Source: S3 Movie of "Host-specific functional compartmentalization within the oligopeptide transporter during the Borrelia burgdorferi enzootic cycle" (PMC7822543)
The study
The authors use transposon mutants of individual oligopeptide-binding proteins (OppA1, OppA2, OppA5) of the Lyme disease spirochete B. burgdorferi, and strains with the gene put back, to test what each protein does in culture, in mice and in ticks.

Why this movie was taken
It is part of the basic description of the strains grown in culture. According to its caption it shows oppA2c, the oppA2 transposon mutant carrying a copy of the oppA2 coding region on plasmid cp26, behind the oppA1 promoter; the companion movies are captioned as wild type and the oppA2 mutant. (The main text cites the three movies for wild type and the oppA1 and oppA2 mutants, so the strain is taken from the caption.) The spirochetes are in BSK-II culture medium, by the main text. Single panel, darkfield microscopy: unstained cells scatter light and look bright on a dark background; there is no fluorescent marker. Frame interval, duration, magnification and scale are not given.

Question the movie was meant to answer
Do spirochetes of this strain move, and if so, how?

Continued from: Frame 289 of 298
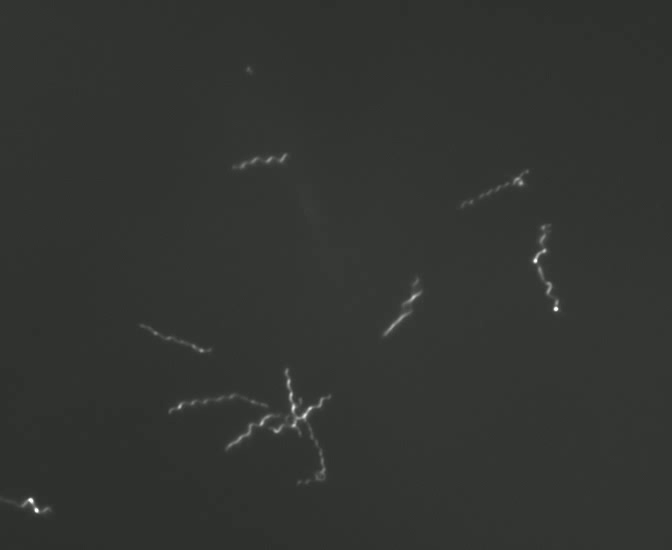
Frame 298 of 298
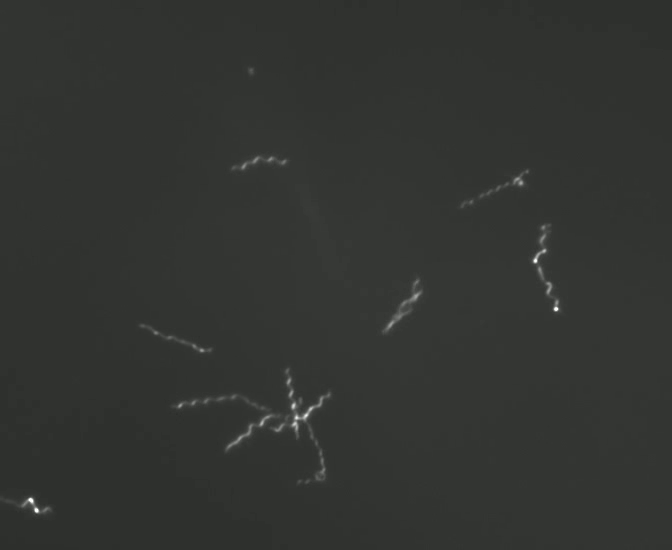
The cell right of centre is cycling quickly between shapes: the same three forms, straight lower half, doubled arc and zigzag, recur about every three frames, while its lower end stays nearly in place. The straightening I described last time was therefore one phase of a fast, repeated motion, probably rolling, flexing or both. Its doubled outline may blend two phases. The true rate could be faster than this sampling shows.

The uppermost cell reverses from a sag to an arch. The cell above the pair keeps its inner bend and shifts toward the crossing by less than one undulation, too little to separate thrust from drift. The lowest cell keeps its waves, and the faint left, kinked, sharply bent and lower-left cells hold still.

The movie shows that many *oppA2c* spirochetes move, by flexing, rolling, pivoting and passing waves along the body, often intermittently. One cell turned a backward wave into a short advance, but none made a sustained run. Their flagellar motors are probably working; tangling, attachment or uncoordinated ends could limit travel. Any role of *oppA2* needs the companion movies.

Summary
*B. burgdorferi* moves by rotating flagella enclosed beneath its outer membrane. Other work shows that motors at both poles bend the cell into a flat wave and, by coordinating, let it run, pause or flex (PMC6663468). The flagella are not visible here.

The *oppA2c* cells mostly bent, rolled and pivoted in place. By frame 23 some were reshaping and others were rigid. The cell right of centre switched between zigzag, arc and smeared outlines until frame 298, often about every three frames, with pauses (such as frames 198–228). The lower-left cell flexed around frames 59–75, paused, and resumed before frame 231.

Two cells passed clear waves along their bodies. In the cell above the pair, three to four undulations ran toward one end in frames 40–80, with a brief repeat around frame 240. In the uppermost cell they ran toward the inner end around frames 92–104 and toward the outer end in frames 147–178 and 210–225. In between, it slid inward about 1.7 undulations (frames 178–210) while its crests stayed fixed in the medium.

The lowest cell drifted to the sharply bent cell by frame 74, pivoted beside it (frames 92–165), lay across it by about frame 151, lifted clear of its bend by frame 178, and ended in a tangle of several cells. The drifting particle reached the edge of the field by about frame 115 and was gone soon after frame 180; the other stayed put all movie and is probably stuck. The lowest cell's possible thrust (frames 231–254) therefore cannot be separated from drift.

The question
Yes, many spirochetes of this strain move, by travelling waves, reversible flexing, apparent rolling and pivoting, often with pauses. The cell right of centre (frames 41–106, 230–298), the faint left cell (frames 100–131) and the lower-left cell show flexing best. Three cells, the kinked one, the one above it and the sharply bent one, stay essentially rigid and act as internal controls: drift alone does not reshape cells.

Swimming is brief. The uppermost cell's advance, about a third of its length and against the earlier drift, is the best evidence of thrust, because drift would have carried its crests along. No sustained run occurs, and flat projection cannot fully separate rolling from bending. Without a time or length scale there are no speeds. In the companion movies, wild-type cells bend and undulate while moving roughly as far as loose particles, and the few *oppA2* mutant cells mostly bend in place; neither shows an obvious long run. One field per strain, with different flow, cannot show an effect of *oppA2*.

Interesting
1. The uppermost cell's wave reversed between about frames 104 and 147. A switch in motor direction is the simplest cause, but the motors are not seen. Equal waves gave no advance at some times and an advance with almost no slip at others, so restraint probably matters. Faster imaging of labelled flagella in free and tethered cells would test both.

2. A tangle grows: a pair beside the sharply bent cell (frame 1) becomes a crossing of several cells (frames 210–298). Flagellar motion might help cells entangle, or drift might deliver them to a stuck cell. The gathering is clear; the cause is not. The lowest cell's swing also turns toward the direction of drift, as flow would turn a body held at one end. Compare live cells with motor-inhibited or flagella-less cells under controlled flow with tracer beads.

3. The rigid cells carry a bright spot or small loop near one end (frames 1–298). These could be membrane blebs, folded ends or attachment points, perhaps on damaged cells. I am confident of the association in three cells, but not of its meaning. Viability staining, membrane labelling and cryo-electron tomography could distinguish them.

